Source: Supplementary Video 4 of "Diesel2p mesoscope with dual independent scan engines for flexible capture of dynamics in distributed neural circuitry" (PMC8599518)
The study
The authors build a two-photon microscope with a large field of view and two separately steered laser scanning pathways, and test it by calcium imaging of neurons in the living mouse brain.

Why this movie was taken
It is a test of setting the two pathways differently. An awake transgenic mouse expresses the calcium sensor GCaMP6s (shown in grey, brighter when calcium rises) in excitatory neurons and is imaged through a cranial window. Two cortical regions 4.36 mm apart, both at 371 µm depth, are recorded simultaneously. Left panel, Pathway 01: 1500 x 1500 µm, 1024 x 1024 pixels, 15 frames/s, scale bar 300 µm. Right panel, Pathway 02: 256 x 256 µm, 256 x 256 pixels, 58 frames/s, scale bar 50 µm. Both are labelled as displayed at 5x real time; no clock is printed, and the real time between movie frames is not stated.

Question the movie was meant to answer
What can be seen of neuronal calcium activity, and how does it change over time, in each of two distant regions recorded with different field sizes and frame rates?

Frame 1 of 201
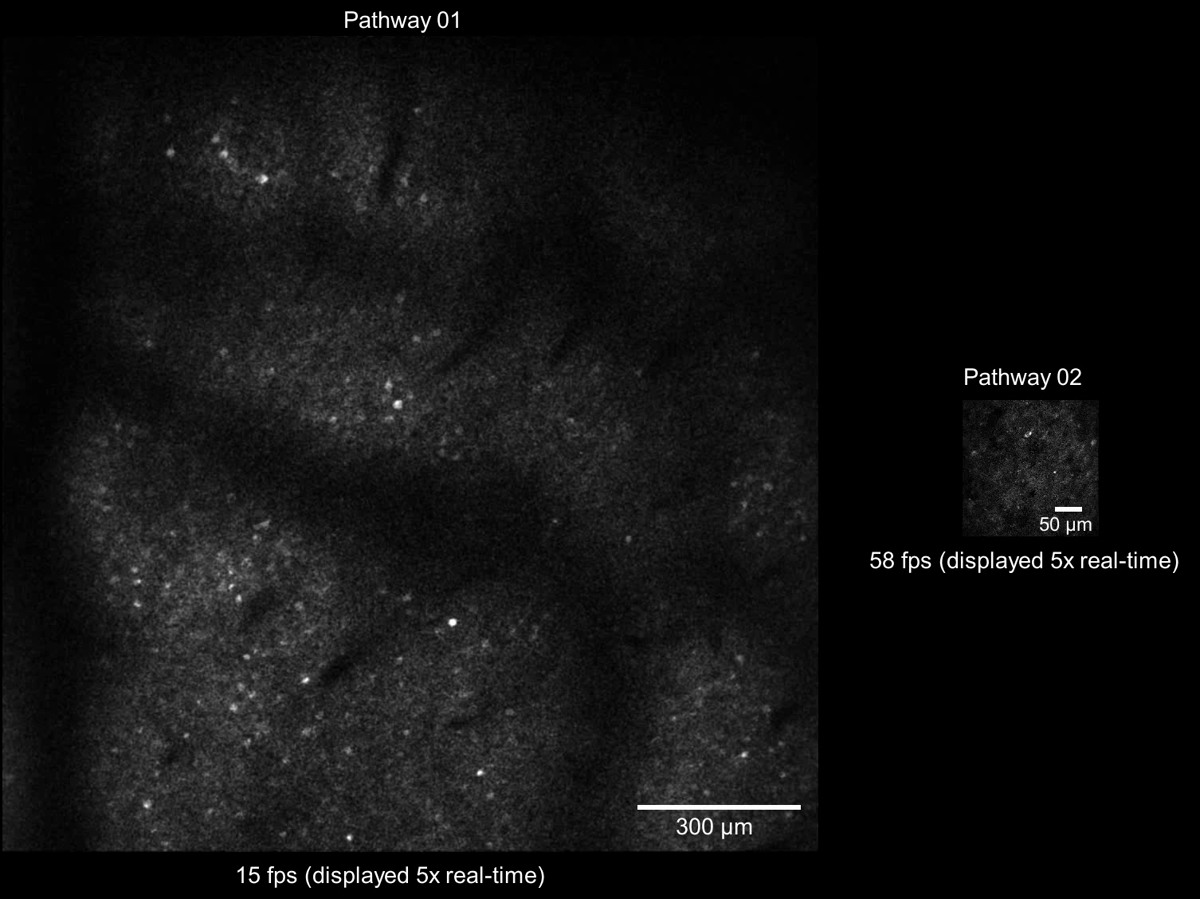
The system is the awake mouse's cortical excitatory network, sampled in two patches 4.36 mm apart and 371 µm down, probably deep layer 2/3 or near layer 4 depending on the area. When one of these neurons fires, voltage-gated channels admit calcium; GCaMP6s binds it through calmodulin and brightens. In other work this sensor rises over roughly a hundred milliseconds or more and decays over about a second, so each flash sums a burst of spikes rather than marking single ones. The recording asks which cells fire, when, and whether the distant patches change together. Close timing between them is not readable directly: in a companion movie with overlapping fields, the same cells brighten three to five frames later in the 15 frames/s panel.

At this moment activity appears sparse: in the large region a few dozen cell bodies, each around 10-15 µm across, stand out from a dim, grainy haze of neuropil, the axons and dendrites of many labelled cells, and a handful are very bright. One frame cannot separate a neuron that is firing from one that is steadily bright through high expression or poor health. Broad dark bands and short dark streaks are probably blood vessels, the broad ones surface vessels shading the tissue below, so silence there is not evidence of inactivity. In the small region, mostly dim neuropil shows, with one ring-like soma and a few small bright spots, possibly processes or parts of somata.

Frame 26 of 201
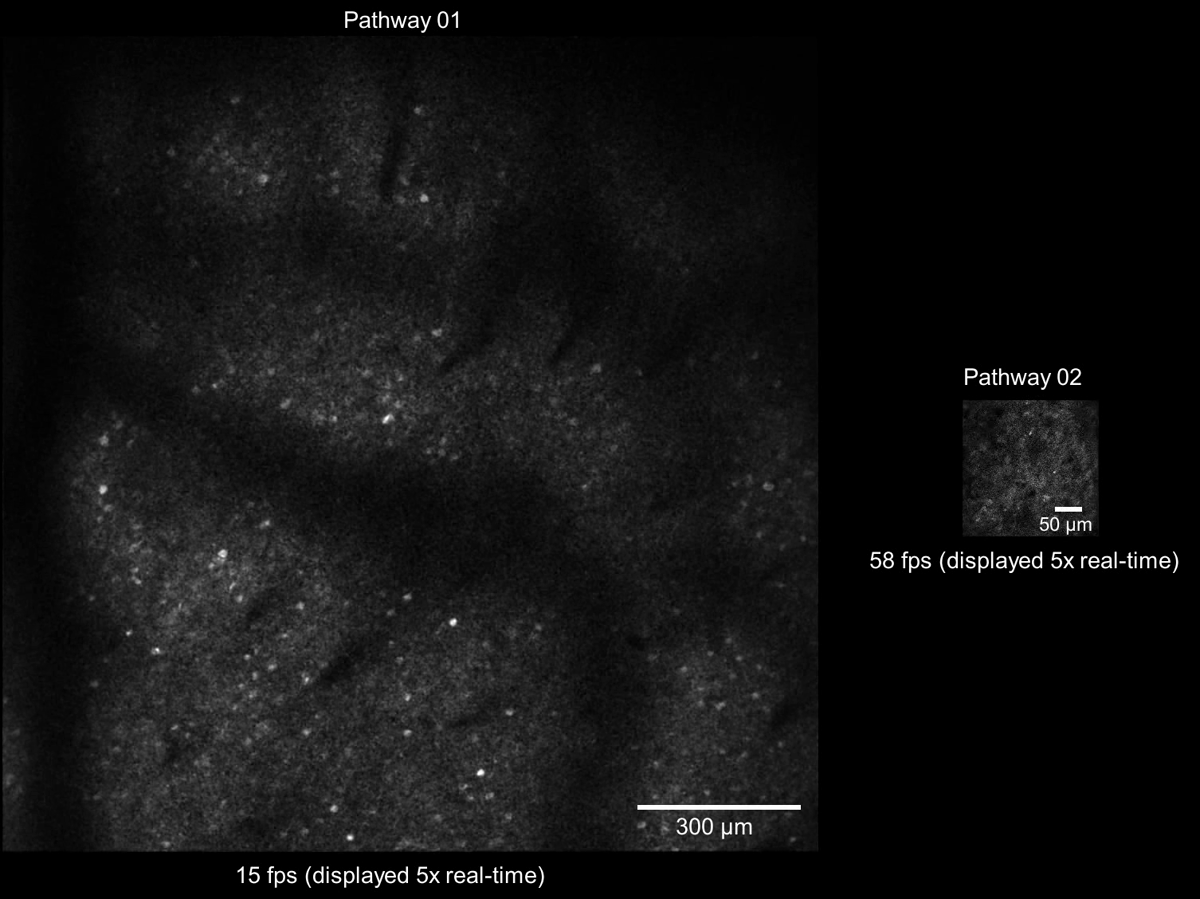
Firing is passing from one set of excitatory neurons to another, rather than rising or falling across the whole large region. Several neurons bright at the start, including a small group at its upper edge, have faded as calcium is pumped out and leaves GCaMP6s. Others near the broad shadowed band have lit up, some only late in the interval. Two neurons roughly 35 µm apart show this clearly: one dims while its neighbour brightens. The tissue shifts sideways by less than half a micrometre, so movement is an unlikely cause. Such neighbours probably receive different inputs, though this does not show that one inhibits the other.

A few somata stay very bright throughout, which fits sustained firing or high baseline fluorescence.

Firing moves on in the small region too. Its ring-like soma fades, two somata about 25 µm apart light up together past midway, and another flares as they decline. The neuropil swells early, falls back, then recovers around dark, rounded gaps, perhaps quiet somata or vessels. This may reflect changing axonal and dendritic activity, but no clear coupling with the large region is visible.

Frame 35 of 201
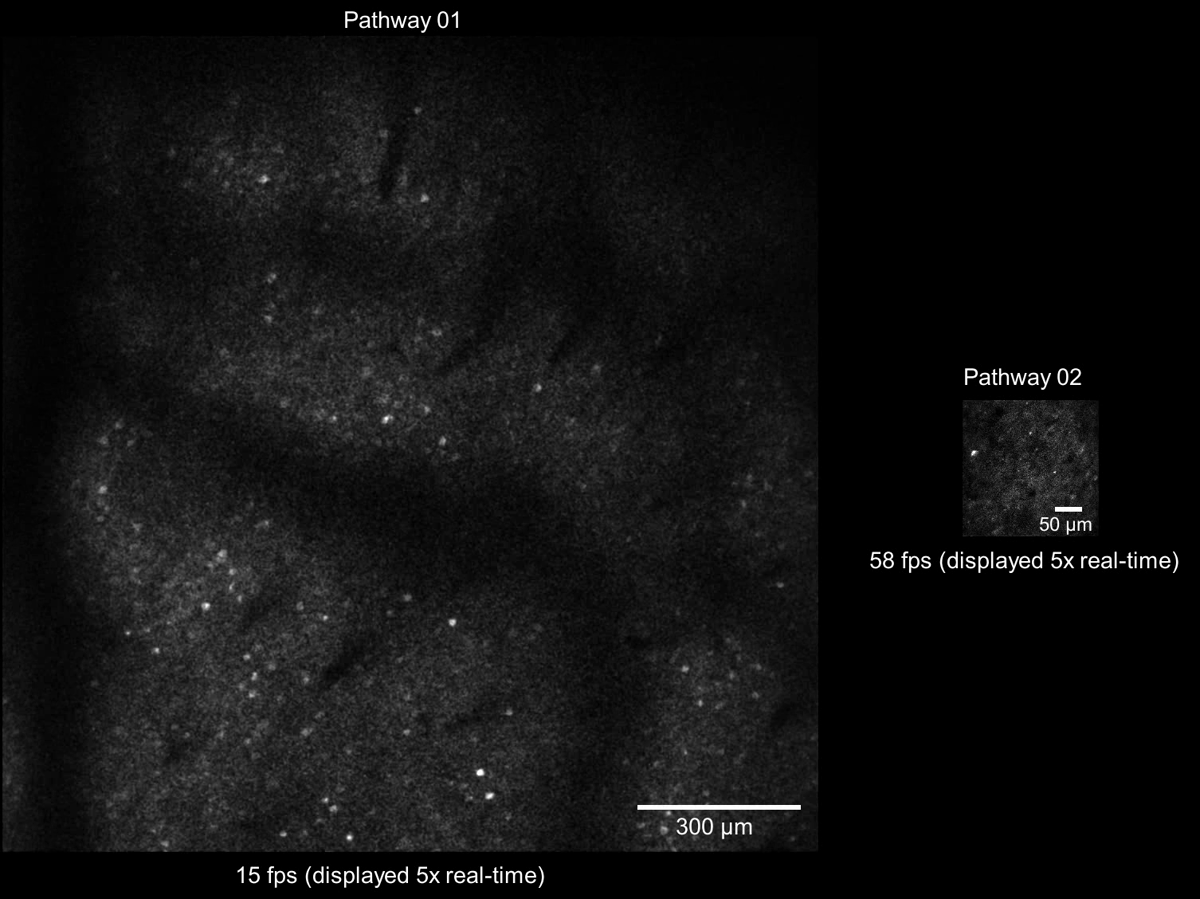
Excitatory neurons keep taking turns, but now against a falling background. In the large region the neuropil and many somata dim after a brief early peak, while a few cells start new calcium transients. One already bright lower soma climbs a little further, and a neighbour about 45 µm away brightens within about two frames of it; both stay bright, so they are probably firing repeatedly, with each burst adding calcium before GCaMP6s can decay. Another neuron below the broad vessel shadow lights up only at the end. Such abrupt rises and slower fades fit rapid calcium entry followed by slower extrusion and unbinding from the sensor.

In the small region, one cell-sized spot, probably a soma, brightens gradually and then strongly as the surrounding neuropil dims, so a single neuron can be active while its local network quiets. Neuropil weakens in both patches over this interval, perhaps through a shared change in arousal or input, but one coincidence cannot establish coupling, and a small focal shift could also contribute.

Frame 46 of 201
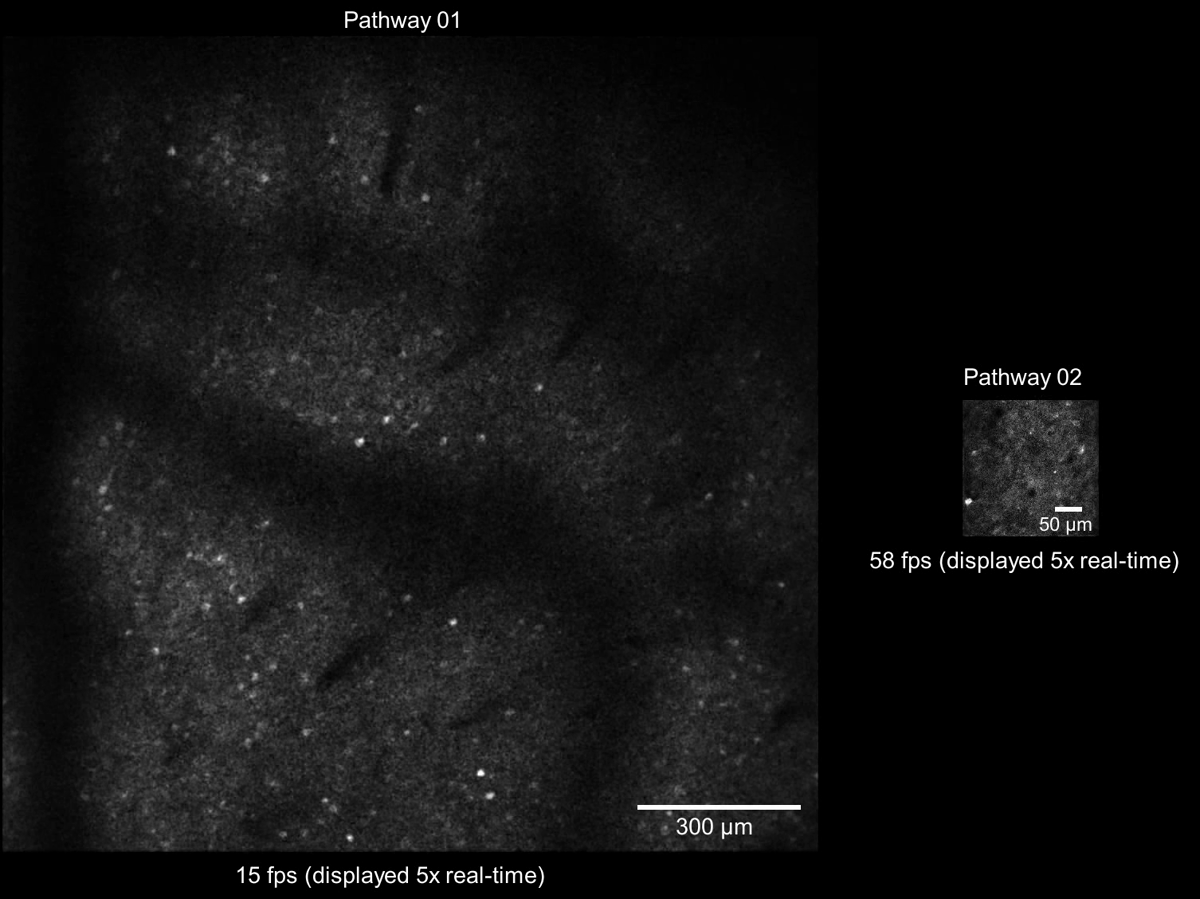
Activity in the small region now passes between individual neurons while its neuropil recovers strongly, by about half. The soma that lit earlier peaks near the start and then declines. While it is still bright, a second soma about 90 µm away brightens quickly and stays bright. Their overlap shows two cells with separate calcium transients, not one cell displaced by tissue movement. A third, on the opposite side, climbs more slowly to the end, and a fourth gives only a brief early transient. Probably more axons and dendrites are active too, since the neuropil brightens around the dark gaps.

In the large region, neurons keep turning over. One at the margin of the broad vessel shadow brightens early and remains bright, fitting repeated bursts, and a few near the upper edge also rise. Meanwhile several lower cells lose signal as calcium is cleared. Neuropil recovers here too, though much less: about 10% near the upper edge, 6% below the shadow and little on the far side. The two patches therefore move in the same direction again, so a shared change in arousal or input stays possible, with local inputs setting its size.

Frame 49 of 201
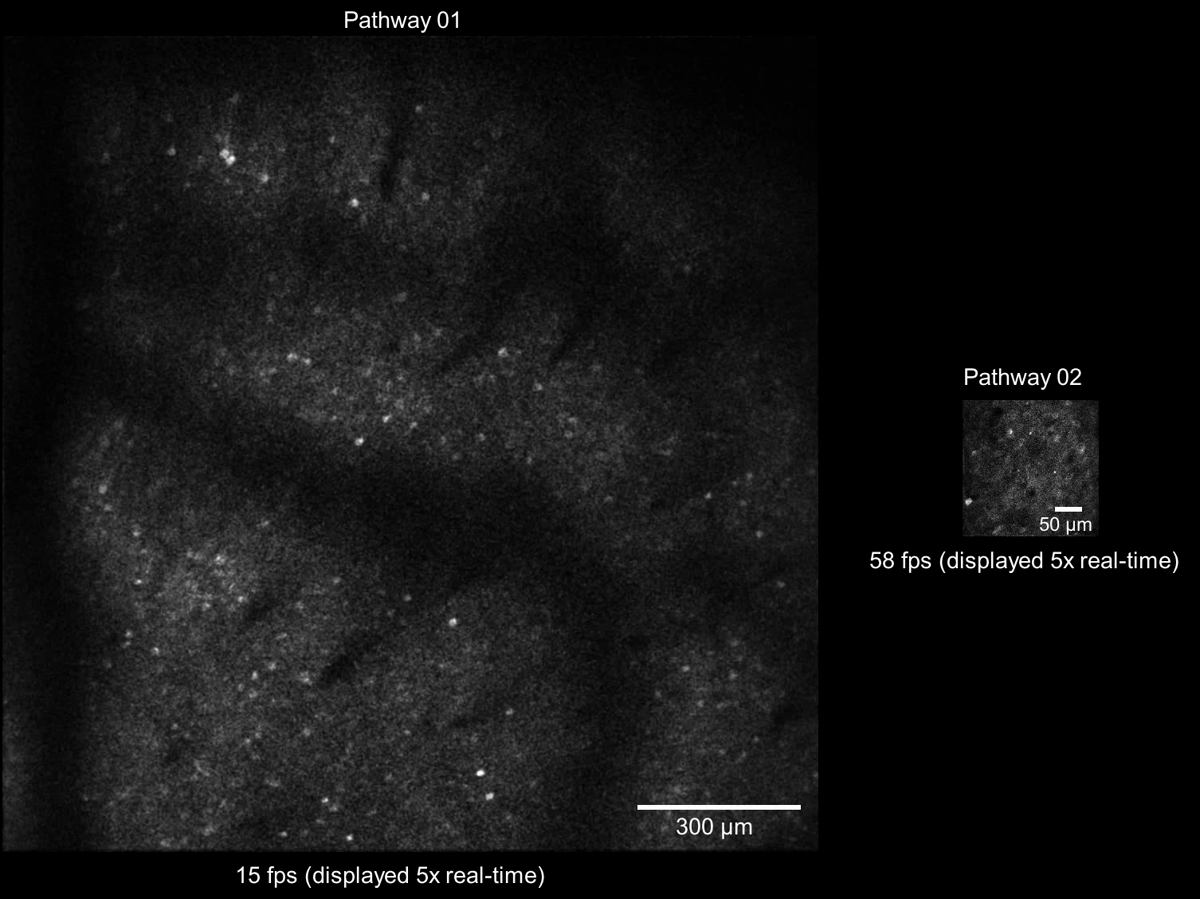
Excitatory neurons across the large region now fire almost together, rather than taking turns. At least eight somata, some nearly 800 µm apart, reach half of their rise within about a frame of each other. They include two about 30 µm apart above the broad vessel shadow, a touching pair and a strong single cell near the upper edge, and two below the shadow. The touching pair and the single cell are still climbing at the end, so calcium is probably entering faster than it is cleared. Neuropil brightens by 5-7% in every part of the region, as expected if many axons and dendrites load calcium in a brief common volley. Light bleeding between touching somata could exaggerate their synchrony, but not that of distant cells. This qualifies the earlier example of neighbours with opposite changes: proximity predicts neither.

Meanwhile, some cells fade as calcium is extruded, while the persistently bright somata change little.

In the small region, the second soma dims and another gains signal as the neuropil weakens. Its larger neuropil rise came just before, and with the panels out of step the two swells could be one shared event.

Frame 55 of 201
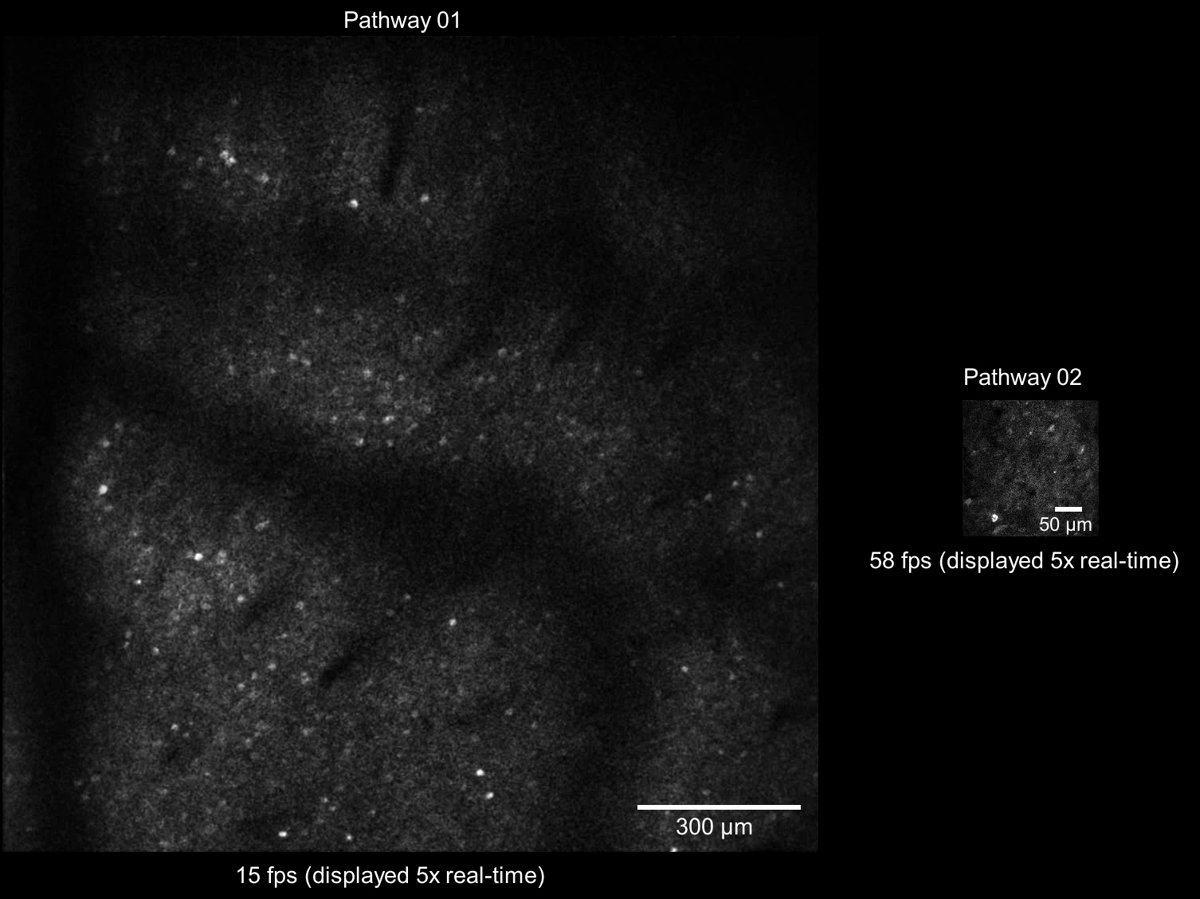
Firing shifts to the tissue below the broad vessel shadow, where two excitatory neurons about 215 µm apart light up almost together midway through the interval, even as the neuropil falls across the large region. The steep rise in GCaMP6s signal fits a spike burst opening calcium channels faster than pumps can respond. Both somata then stay bright to the end, through continued firing, slow sensor decay or both. Their near-coincidence could reflect shared input, but one pairing may be chance. Beside one of them, a neighbour about 40 µm away shows a dimmer ring, as expected when GCaMP6s is kept out of the nucleus, an arrangement typical of healthy labelled cells.

Meanwhile, the touching pair near the upper edge stops climbing and begins to fade as calcium is cleared, as does a soma bordering the shadow. The strong single cell near that edge keeps most of its signal.

In the small region the neuropil also falls, and a new soma about 60 µm from the previously bright edge cell flares only at the end, while that edge cell has dimmed. It lags the large-region onsets on screen, so these transients offer no evidence of synchrony between the patches.

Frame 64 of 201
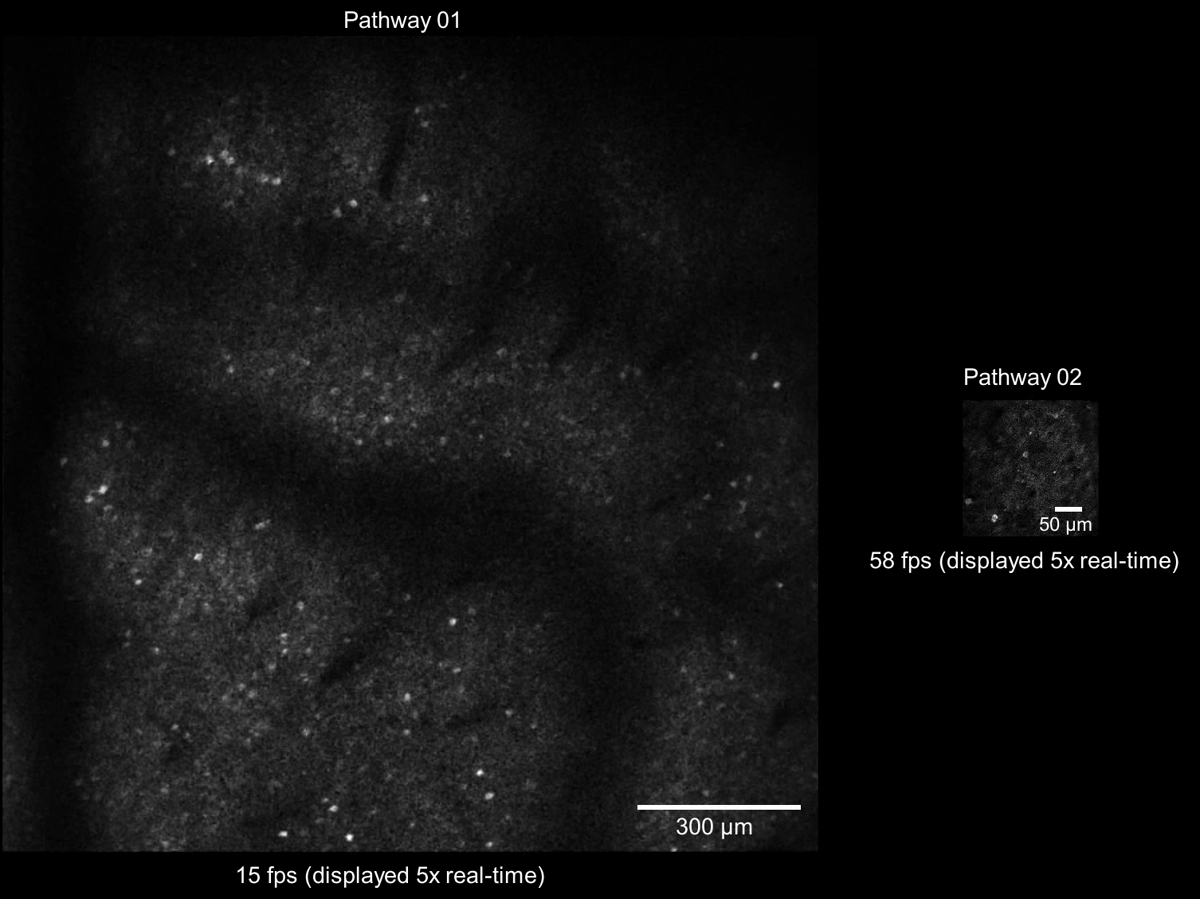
Activity turns over in small neighbourhoods of excitatory neurons while the background network first swells, then quiets. Neuropil brightens briefly in both patches and then dims, most clearly in the small region, where it loses over a third from its peak. This repeated shared decline strengthens the idea of a common arousal or input change, though brain movement shifting the focal plane remains possible.

Around the large region's neuropil peak, neurons there start new calcium transients: one beside the touching pair near the upper edge and another about 100 µm along the same row, a closely spaced cluster below the vessel shadow, and two somata about 65 µm apart at the far side, one brightening before the other. Their onsets fall within a few frames, so the swell probably includes many cells recruited loosely together rather than one sharp volley. The two neurons that earlier lit together now decline as calcium is cleared, while a neighbour about 30 µm from one of them brightens.

In the small region, the recently flared soma outlasts the neuropil peak, then fades, fitting a prolonged burst followed by slow sensor decay. A ring-shaped soma lights briefly and an edge cell flares again.

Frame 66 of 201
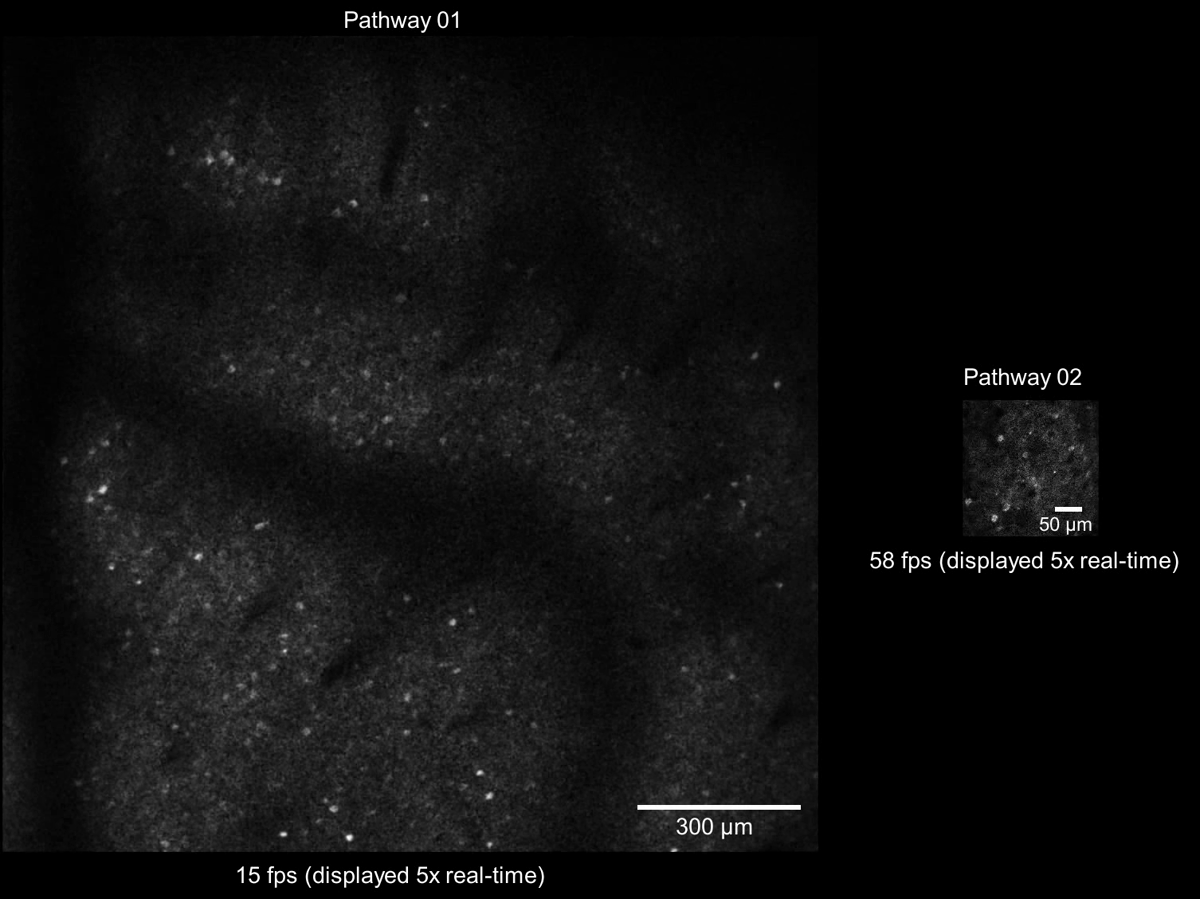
The large region's network quiets throughout while the small region's network switches back on. In the small region, the neuropil brightens by about a fifth from its trough, and several cell-sized spots rise with it, most clearly a probable soma about 150 µm from the one that flared earlier. A near-simultaneous rise in somata and neuropil fits a brief local volley, with many axons and dendrites loading calcium as a few cells burst. A small focal shift could also bring new cells into view, although the dark gaps keep their general arrangement.

In the large region, the neuropil dims by 8-13% in every part, and several active neurons, including the touching pair near the upper edge, fade as calcium is probably cleared. The brightest lower cells persist, and one soma below the shadow begins a new transient. Somata hold their lateral positions, so sideways movement does not explain the fading. These opposite changes span only two frames, less than the likely offset between the panels, so they could be the same dip seen slightly later in the large region and do not show independent drive.

